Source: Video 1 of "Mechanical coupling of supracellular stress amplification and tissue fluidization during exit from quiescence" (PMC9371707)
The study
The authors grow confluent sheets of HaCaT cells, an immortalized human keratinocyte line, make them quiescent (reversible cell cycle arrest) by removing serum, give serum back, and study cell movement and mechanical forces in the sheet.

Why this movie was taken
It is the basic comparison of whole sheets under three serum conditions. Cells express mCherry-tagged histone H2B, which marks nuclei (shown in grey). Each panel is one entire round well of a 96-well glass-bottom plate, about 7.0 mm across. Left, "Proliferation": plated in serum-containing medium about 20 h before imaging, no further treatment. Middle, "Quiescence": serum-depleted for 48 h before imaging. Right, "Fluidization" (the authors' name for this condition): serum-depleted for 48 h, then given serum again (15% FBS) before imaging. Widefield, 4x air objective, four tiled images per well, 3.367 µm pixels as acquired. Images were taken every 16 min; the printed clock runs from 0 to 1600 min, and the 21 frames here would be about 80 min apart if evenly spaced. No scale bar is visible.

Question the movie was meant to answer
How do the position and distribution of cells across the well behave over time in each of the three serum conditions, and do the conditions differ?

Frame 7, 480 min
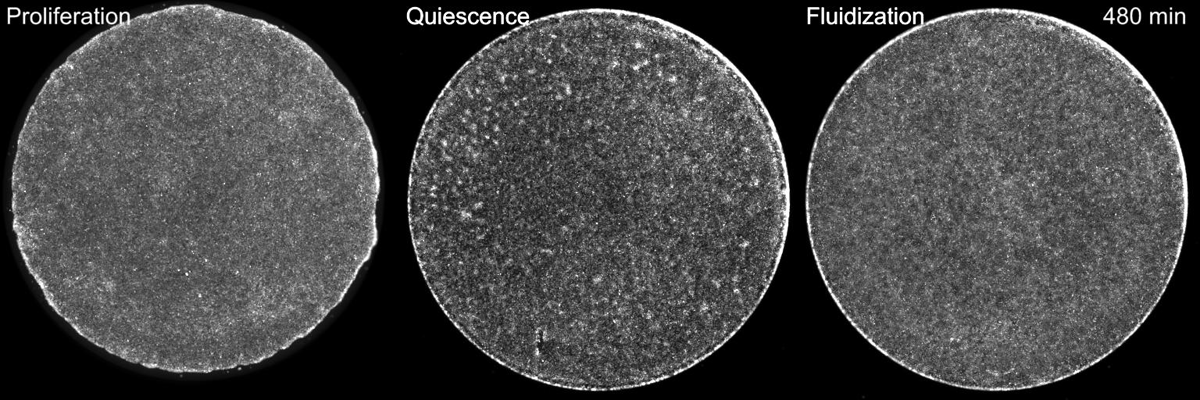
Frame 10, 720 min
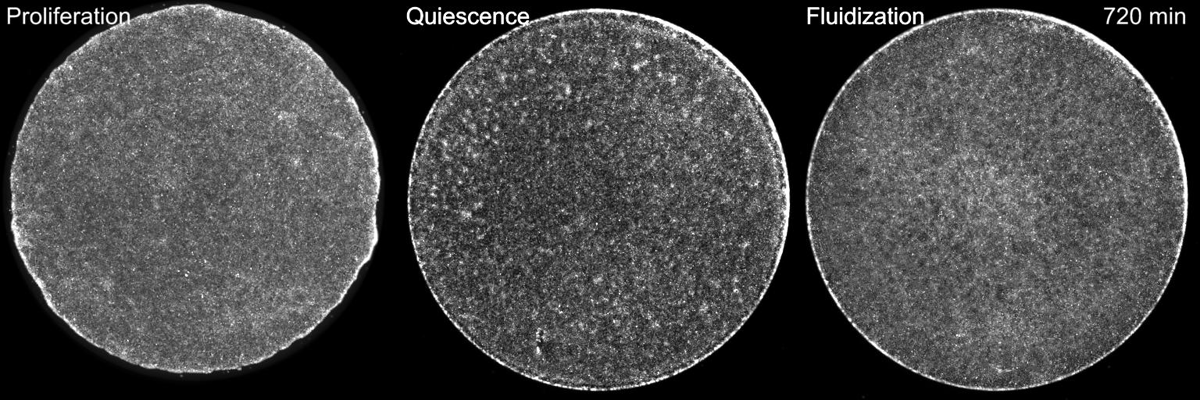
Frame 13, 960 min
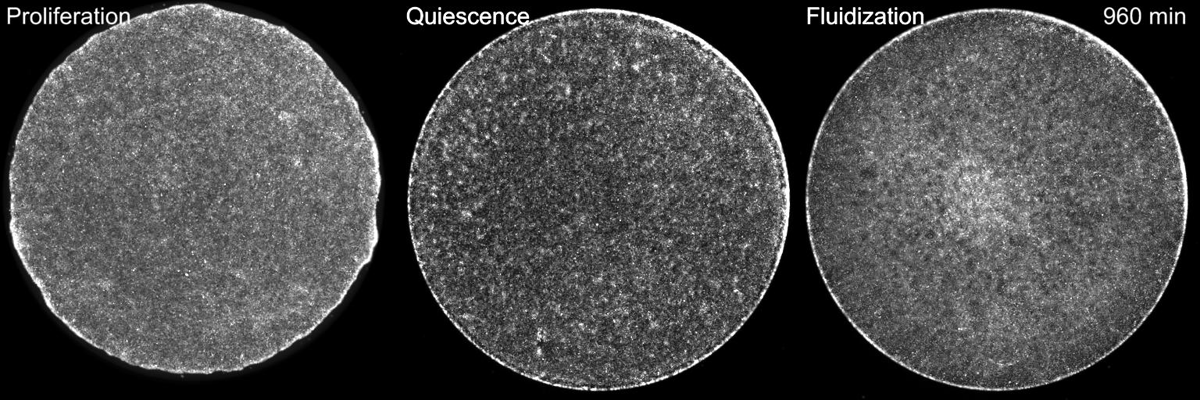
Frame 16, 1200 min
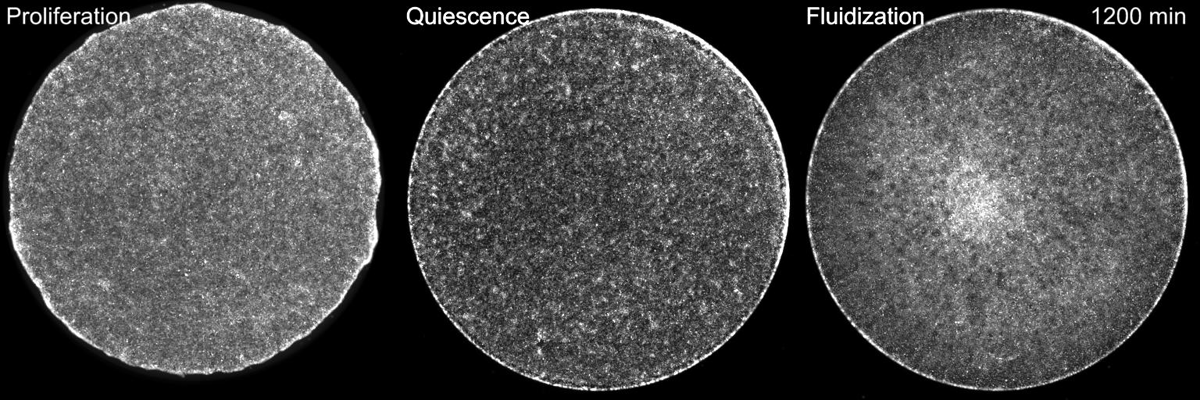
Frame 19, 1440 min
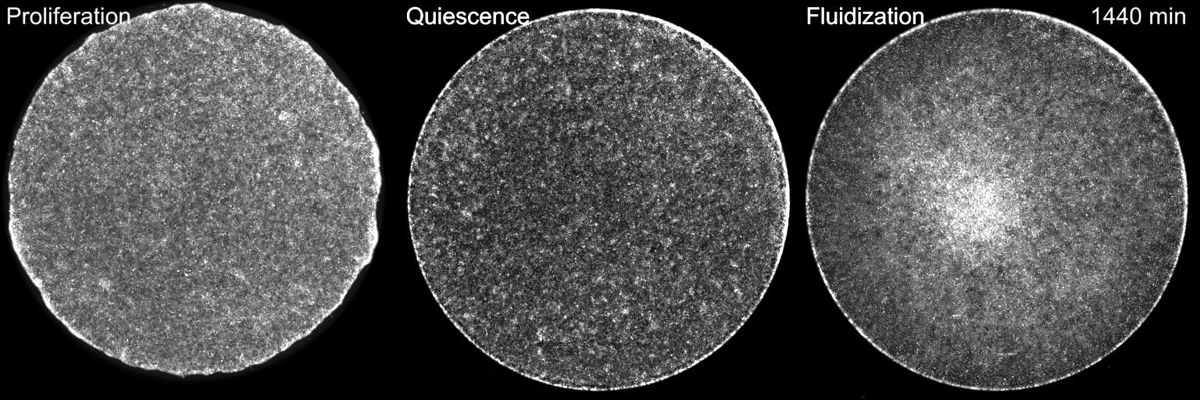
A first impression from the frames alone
The confined sheet organises into one persistent radial sink, without visible rotation or oscillation. Seen: landmarks on different sides head to one core, its position stays fixed, and the flow holds near 30 µm/h to the end with no visible reversal or large swirl. Known: confined epithelial sheets and active polar fluids often rotate, form several swirls or breathe in and out. Inference: the sheet may have adopted an aster-like polarity pattern with a single inward-pointing defect across about 7 mm. The circular wall could select this pattern, for example if outer cells polarise away from the boundary.

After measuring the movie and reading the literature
Re-fed skin-cell sheet streams to one center
In the two wells shown after serum is given back, the whole 7 mm sheet of skin cells flows inward to one place without reversing during the movie, and in one well the middle slowly swirls; the inward flow is in the source paper and the single swirling center is in the same laboratory's 2024 paper.

What this movie cannot test comes first: it has no polarity marker, no other well shape and one re-fed well. The proposed cause, a polarity aster selected by the round wall, is therefore inference.

A sheet of human skin cells filled a round well, was starved of serum for two days and was fed again. The first reader saw it stream into one fixed sink without rotating or oscillating.

The sink is real in 2 of 2 re-fed wells, this one and Video S2. Motion is slow and patchy until about 320 min. From about 480 min to 1600 min nearly every patch moves inward and nothing reverses. Mean inward speed peaks near 30 µm/h and falls to about 23 µm/h. The quiescent well is still and the proliferating well drifts slightly outward, so drift and tiling are not the cause. Synthetic sinks and rotations were recovered.

Parts of the observation fail. In this one well the core rotates: curl triples while convergence halves, and tangential motion has one sign in 12 of 12 core sectors at three late times. Twelve of 12 tracers started 1 mm out turn 17-20°; tracers from 2 mm or more hardly turn. The turn is too small for the eye. The radial share of flow drops to 0.75 at the end, and the stagnation point wanders by about 0.4 mm.

The interpretation is partly supported. There is one +1 flow centre, but it is an inward spiral. A start at the wall fits S2, where the rim leads in 12 of 12 sectors; in S1 mid-sheet leads in 9 of 12.

The source paper reports the flow from edges to centre and plots the mean field of eight wells with one convergent centre (Fig. 1C). It explains this with a contractile gel; its simulations change little with polarization and give one centre in a square too. The same laboratory's 2024 paper reports essentially the reader's idea: polar ordering in round 7 mm wells by vortex-antivortex annihilation, one persistent +1 defect of either spin, less uniform order in square wells, and later reversal (PMC11023523). The proposed shape test has thus been done in square wells.

The finding is correct in outline, wrong about rotation, and already known. The only remainder is where inward motion starts, which seems to differ between two wells, against the published statement that order always spreads from the edges. With one well each way, this is a weak lead.

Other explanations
1) Contractile active gel with a fixed wall, no polarity (the source model). For: gives one central contraction with fixed-displacement edges. Against: its early dense rings and clumps are not seen in S1, traction has decayed when speed is highest (Fig. 2F, on gels), and it offers no evident reason for a late swirl (inference). About 0.3, not exclusive of the main account.
2) Flow down a pre-existing density gradient. For: S2 starts with a less dense middle. Against: flow continues for hours up the gradient once the centre is denser. At most a trigger, about 0.1.
3) Imaging artefact (drift, tiling, focus, scaling). Against: 2 of 2 neighbouring wells show no inward pattern, and PIV passes synthetic controls. Below 0.02.
4) Core swirl is a PIV error from bright saturation. Against: under 1% of panel pixels saturate, curl is stable over 3 of 3 windows, zero-curl controls return zero, 12 of 12 sectors and tracers agree. About 0.05.

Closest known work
Nearest: PMC11023523 (opened at search passages; same group, 2024). Same: quiescent HaCaT in round 7 mm wells, serum, movement to the well centre, one persisting +1 defect with clockwise or counterclockwise spin (n = 8 wells for the defect counts). It adds ordering by defect annihilation, square wells, a model in which polarity turns away from the wall, and late reversal. Differs: 3 days of starvation; order 'consistently propagated from the edges to the center', which the one S1 well does not cleanly follow. What is left as new is only that possible exception.
PMC9371707 (source, opened): same inward flow, average of 8 wells; contractile model.
PMC6131553 (opened at passages): same serum system, integrin beta4 and Golgi polarity aligned with migration; no single-sink analysis in those passages.
PMC11132034 (opened at passages): NIH3T3 in 0.4-1.2 mm circles, inward migration with a wavefront from the boundary and near-zero tangential order; slower (2.4 µm/h).

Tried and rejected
Drift and tiling as the cause: rejected by the two neighbouring wells. PIV bias: rejected by synthetic sinks and rotations. S1 and S2 as the same well flipped: correlation 0.58 at frame 1 and 0.78 at frame 20 with the flip, but -0.32 at frame 9, and early flows differ, so probably different wells. Swirl in S2: small, no control, not claimed. A clean inside-out wave in S1: rejected, 3 of 12 sectors go the other way. Checks timed out and gave no data. Searches for radial sinks, spirals and rotation in confined sheets found no closer match.

